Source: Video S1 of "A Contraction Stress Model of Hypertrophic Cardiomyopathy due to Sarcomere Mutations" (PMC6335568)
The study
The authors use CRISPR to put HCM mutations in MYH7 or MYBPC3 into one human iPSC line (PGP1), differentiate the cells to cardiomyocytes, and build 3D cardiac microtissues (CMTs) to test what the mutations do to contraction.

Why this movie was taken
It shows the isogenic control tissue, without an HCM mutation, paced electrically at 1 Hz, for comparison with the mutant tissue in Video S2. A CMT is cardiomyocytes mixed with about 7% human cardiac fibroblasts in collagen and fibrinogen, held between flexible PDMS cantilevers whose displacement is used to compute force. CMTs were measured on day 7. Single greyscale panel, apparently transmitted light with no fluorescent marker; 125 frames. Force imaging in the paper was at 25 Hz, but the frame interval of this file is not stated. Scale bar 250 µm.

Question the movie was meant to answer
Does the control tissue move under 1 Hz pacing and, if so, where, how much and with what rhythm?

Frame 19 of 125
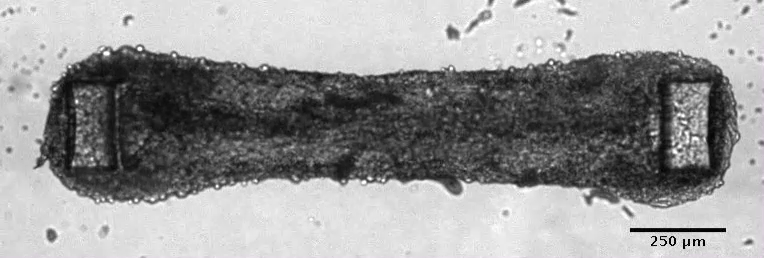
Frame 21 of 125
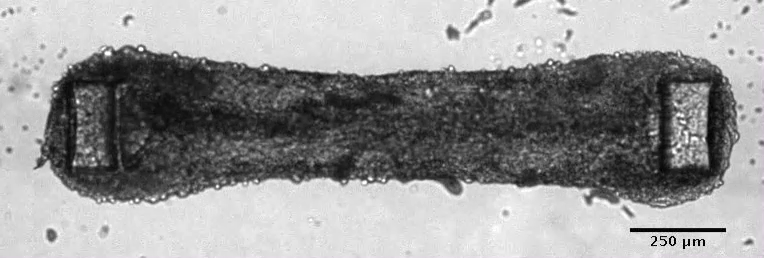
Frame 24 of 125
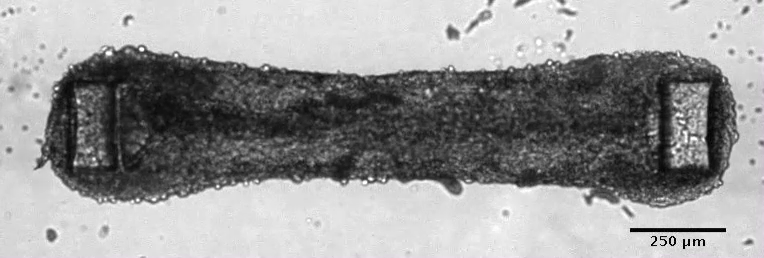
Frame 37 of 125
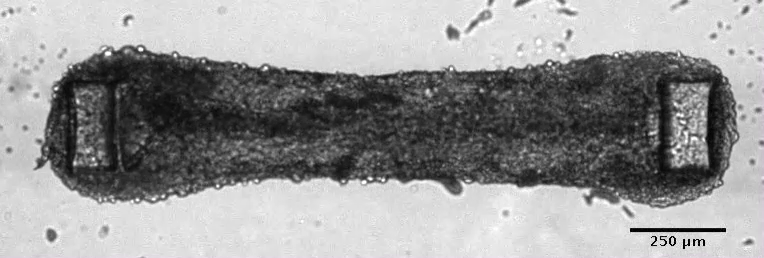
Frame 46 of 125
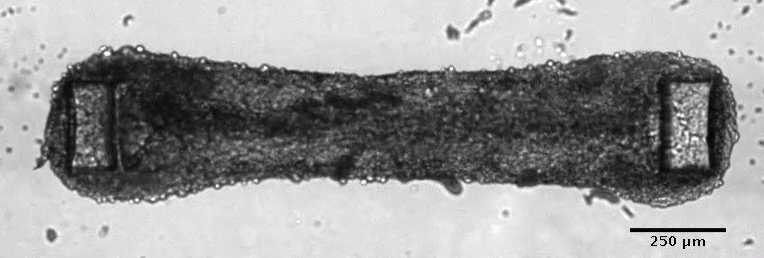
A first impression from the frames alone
The beat interval is about twice the one quoted for the companion tissue, so 2:1 capture of the pacing is a live alternative to a faster file. Seen: onsets near frames 18, 70 and 121-122, 51-52 frames apart. The notes give 26 frames for the companion mutant; that value is not from this movie. Both intervals exceed an exact 50 or 25 frames by a similar 3-4%, which suggests (inference) one pacing clock and either a factor of two in saved frame rate or one response per two pulses. The length of 125 frames would be exactly 5 s at the paper's 25 Hz, which favours 25 Hz and therefore 2:1 block. Against it, time to peak (about 9 frames) and twitch length (about 35 frames) would then be about 0.36 s and 1.4 s, long for iPSC-derived heart tissue near 37 °C, though cooling or a long action potential could explain them. If 2:1 block is real, control and mutant would be compared at different effective rates, which alters force and relaxation kinetics.

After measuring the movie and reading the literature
Control heart tissue may skip every second pulse
In its movie the healthy control heart tissue beats once for every two beats' worth of frames in the mutant movie, so either it answered only every second electrical pulse, or it was paced or saved at a different rate from the one stated.

The decisive tests, timestamps, a stimulus log and electrical recording, cannot be run on these files. What follows narrows the choice but does not settle it, and it concerns one control tissue with two full twitches.

The tissue contracts by drawing both cantilevers inward, and the beat spacing is real. Its two intervals are 51.5 frames, against four of 25.6-25.8 in the R502W movie. The ratio is 1.999-2.002 at every threshold tried. One pacing clock therefore probably governs both films, with a factor of two in the tissue, the stimulator or the saved frame rate.

The twitch shape points both ways. The rise takes the same number of frames in both movies, 5.4 against 5.3-5.5 for 10-90%. The paper reports that contraction time does not depend on genotype, with a control mean near 0.34 s and none below about 0.25 s. At about 25.7 frames/s the control's rise fits; at twice that rate it would be about 0.18 s and match no plotted control. The first reader's objection that the rise would be too slow is therefore wrong.

Relaxation argues the other way. Half-relaxation takes about 18 frames, or 0.7 s at 25.7 frames/s; all 16 published controls lie at or below about 0.25 s. At the doubled rate it would be 0.35 s, still outside but closer. Keyframes come every 40 frames in the control file and every 20 in the mutant file, hinting at doubled playback, and blended frame doubling is not excluded. The mutant movie is also slower than its published values, so comparison with those times is loose.

If 25.7 frames/s is right, two unanswered pulses would fall near frames 43 and 95, at 57% and 55% of peak shortening. Neither shows an extra contraction. Refractoriness would explain this, but was not measured, and the absence is equally expected if no pulse was given. Pacing at 0.5 Hz would look identical.

Amplitude does not depend on frame rate: about 21.8 and 42 µN with the supplementary spring constant, near the published means for control and R502W.

The source paper states 25 Hz imaging and 1 Hz stimulation, shows single twitches, and gives no movie frame rate or capture ratio in what I read. The nearest known result is failed capture with drug-prolonged relaxation in rat engineered tissue; human tissues with slower twitches also have a lower maximum capture rate.

I put 2:1 capture at about 42%, a doubled frame rate at 40%, 0.5 Hz pacing at 13% and a spontaneous rhythm at 4%. The practical lesson is not to compare the two movies' kinetics by frame number.

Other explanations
1) Control file saved at about 51 frames/s with ordinary 1:1 capture at 1 Hz (about 40%; includes a mutant file thinned two-fold or a control file doubled by blending). For: keyframe spacing ratio 2; relaxation and twitch width closer to Figs 1G, 2A and 2D. Against: rise about half the paper's and outside its control range; stated 25 Hz; equal per-frame rise would be coincidence. An exact 2.00 ratio is natural for a doubled or thinned file but less so for two separate camera settings. Keyframes concern playback, not necessarily acquisition.
2) Same frame rate, but this tissue paced at 0.5 Hz with 1:1 capture and captioned 1 Hz (about 13%). It gives identical pixels. Against: Methods and caption say 1 Hz. Only a stimulus log separates it from 2:1.
3) Spontaneous rhythm unrelated to pacing (about 4%). Against: it would have to be twice the mutant's interval within about 0.2%; but with only 2 control intervals, regularity is weakly tested.
4) Motion or codec artefact, drift or splicing as the source of the beats (under 1%). Both anchors move inward in opposition over a static background; two of three onsets are away from keyframes.

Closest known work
Nearest: PMC4160570 (opened in passages): rat engineered heart tissue; 4-aminopyridine greatly lengthened relaxation and caused failure of capture under electrical pacing. Same: long relaxation with missed pacing. Differs: rat, drug-induced, measured stimuli. What would be left as new is only that an untreated human isogenic control tissue did so at 1 Hz in a published reference movie, and that is unproven.
PMC4718533 (opened in passages): human engineered tissues; BRAF-mutant tissues had shorter twitches and higher maximum capture rate than wild type. Same: slower-twitch tissue follows pacing less well. Differs: maximum rate mapped deliberately; no 2:1 response at 1 Hz in the passages read.
PMC5575076 (opened in passages): human iPSC cardiomyocytes paced optically at 1-2.5 Hz; only recordings with stable 1:1 pacing analysed. Same concern about capture; different preparation.
PMC6335568 is the source paper (opened) and does not discuss capture in the passages read.

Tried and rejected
Background brightness as an independent clock: only slow drift and codec alternation, so no clock. Frame doubling by plain duplication: excluded, since motion continues in every frame of the fast rise. Doubling by blending: NOT excluded; even frames sit near neighbour midpoints in both files, as codec prediction would also give, though frame 18 departs (0.40 against a midpoint of 0.57 px). PNG metadata: no timing. Response at predicted missed pulses: none seen, weak test. Camera specification search: nothing useful, so camera limits are not used as evidence. Searches for a 2:1 response in human iPSC tissue at 1 Hz found no direct match.

